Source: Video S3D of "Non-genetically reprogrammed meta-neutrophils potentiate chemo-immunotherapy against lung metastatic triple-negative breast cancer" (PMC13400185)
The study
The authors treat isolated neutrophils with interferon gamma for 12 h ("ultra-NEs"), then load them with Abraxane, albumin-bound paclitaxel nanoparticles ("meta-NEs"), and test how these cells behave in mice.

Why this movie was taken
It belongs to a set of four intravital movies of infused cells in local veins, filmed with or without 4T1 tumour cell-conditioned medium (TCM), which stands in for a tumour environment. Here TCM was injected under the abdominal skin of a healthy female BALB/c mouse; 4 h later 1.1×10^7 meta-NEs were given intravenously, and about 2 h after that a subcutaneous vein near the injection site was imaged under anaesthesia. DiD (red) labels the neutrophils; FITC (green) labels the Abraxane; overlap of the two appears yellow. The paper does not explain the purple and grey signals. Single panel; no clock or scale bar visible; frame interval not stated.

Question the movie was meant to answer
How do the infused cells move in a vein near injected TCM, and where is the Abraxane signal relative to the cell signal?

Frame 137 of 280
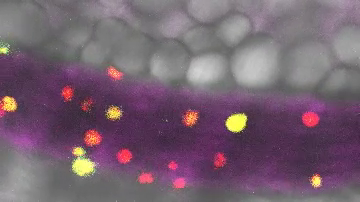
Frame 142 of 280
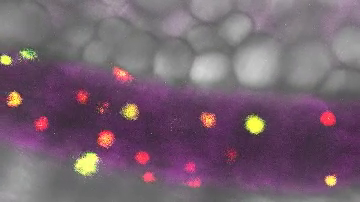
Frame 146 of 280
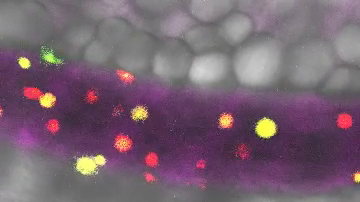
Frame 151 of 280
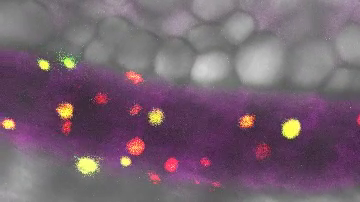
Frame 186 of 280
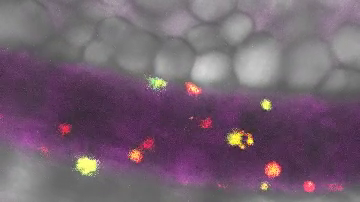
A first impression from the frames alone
A FITC-dominant, at first diffuse body moves along the wall and later becomes compact with DiD and FITC together. Seen: at frames 136-146 it is a scattered FITC cloud with very little DiD and a tapered downstream end. At 151-152 it has a coinciding core inside a wider FITC halo. At 160-168 it overlaps a compact FITC-rich cell, at 176-186 it is again loose and FITC-dominant, and by 208-248 it is compact. Throughout it advances in uneven steps. Inference: besides a poorly stained meta-NE, it could be a host leukocyte that took up released Abraxane or meta-NE debris (FITC without its own DiD), or a drug aggregate gaining label from a neighbour. A host carrier would mean drug transfer between cells in the vein. Focus or overlap with the second cell could also produce the change.

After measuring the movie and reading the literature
Green-looking rolling cell carries both labels throughout
One drug-rich, weakly stained cell rolling along a vein wall shifts between green and yellow, but its red label is already there before it meets another cell and does not rise after the first of its contacts; whether it is an infused cell or a host cell was not tested.

What cannot be tested comes first: without a donor or host marker, a z-stack or raw channels, the identity of this body and the part played by focus are inferred.

The first reader's sequence is in the pixels: one green, cloudy body moves along the vein wall and is later compact and yellow. The proposal that it lacks its own DiD, or gains it from a neighbour, is not supported.

Red label is present in the green phase. In 11 of 11 frames from 140 to 150 the median red-to-green ratio in its bright blocks is 0.42-0.62, while some single blocks fall to about zero, so the display's green does not create that red. The authors' own Figure 3F, from close to frames 144-146, shows a faint DiD spot on the FITC body. By 152-157 it is compact and yellow with a gap still separating it from the cell behind.

Three meetings follow. After the first, DiD does not rise (-1.8k, interval -3.9 to +0.3) and the ratio falls from 0.62 to 0.55. When the doublet parts, the pieces sum to nearly the joined signal. After the second, DiD rises by 3.5k and the ratio by 0.06; this counts against a simple "no gain" claim, but the ratio only returns to 0.61, against 0.62 before any contact. Around the third, near frame 232, DiD had risen beforehand and does not change.

The simplest account is a meta-NE with much drug and little DiD, which looks green when dim because the weaker dye drops out first. Among isolated tracklets richer in DiD, 25 of 25 show the mirror-image trend, losing green when dim. Among other FITC-rich cells only 1 of 2 shows the expected trend, and both vary less than this body. Its two loose phases also differ, 0.43 and 0.55, and a dim second wall body keeps a steadier ratio. Depth or timing offsets between dyes, or uneven content, may therefore add.

The body is unusual: 2 of the 3 detections below a ratio of 0.5, out of 339, are this one. That supports uneven labelling, not transfer. In vitro, meta-NEs keep most paclitaxel for 2 h in TCM, so early release is not favoured.

The paper says the dyes mostly overlapped and does not discuss this body. Only one other movie carries FITC, with few cells, so repetition is untested. The nearest outside paper opened, PMC10674452, follows free particles and host neutrophils. What became of the small body near frame 232 is unresolved.

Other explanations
Host leukocyte carrying meta-NE material (about 12%). For: lowest DiD share in the movie; no host marker. Against the stated form (FITC without its own DiD): DiD is present from entry. Uptake of debris carrying both dyes before entry is untested. Figure S9C shows PTX mostly retained at 2 h in TCM in vitro, with release by 4 h, so early release is not favoured, though these cells were in blood.
Label gained from a neighbour, including a drug aggregate (about 5%). Contact 1: no gain (fall; upper limit +0.3k). Contact 2: D rises 3.5k and D/F rises, which taken alone fits a gain; against it, D/F only regains its value from before any contact, and F rises too. Contact near 232: no gain from just before.
Dying or fragmenting cell, or NET-like spread (about 5%). For: tapered, diffuse shape. Against: compact again within about 4 frames, no lasting loss of F.
Other or mixed (about 3%). Overlap alone fails for 152-157, but explains the larger outline at 161-175 and redder one at 192-203.

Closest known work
PMC13400185 (source, opened): the same body in Figure 3F, undiscussed.
PMC10674452 (opened, passages): nearest outside paper; intravital imaging of 4T1 tumours with free nanoparticles, neutrophils taking them up in blood, PLGA clusters at vessel walls. Same: particle-bearing neutrophils near a vessel wall. Differs: free particles and host neutrophils, no infused preloaded cell.
PMC4928115 (opened, passages): rolling neutrophils jump as tethers break and elongate under shear. Same: uneven rolling. Differs: flow chamber, no drug; no tether resolved here.
PMC8231098, PMC7956485 (abstracts only): trogocytosis reviews. PMC5699187 (abstract only): confounders in lipophilic-dye uptake by vesicles.
Left as new: only a description of one unevenly labelled rolling cell; no new biology shown.

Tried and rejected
First tracker lost the body at 190 and merged it with its neighbour; replaced by watershed with hand-set anchors. Stationary control failed in a check (wrong position), redone in a check: green 43.7k to 41.8k, red 48.2k to 49.6k, with peaks of 47.9k and 55.9k between; no sustained drift. The "big yellow" chain in a check jumped between objects and is not used; a check replaces those chains with isolated, gated tracklets. One tracklet of a check (161-181) includes the doublet and is not counted as another cell. No identical consecutive frames within 131-260 or elsewhere. Colour is stored at half resolution, so halo colour is unreliable. Earlier wording "no step follows contact" and "no DiD gain after either overlap" was too strong and is withdrawn for contact 2. Literature searches found no report of drug handoff from infused loaded neutrophils to host cells in a vein.

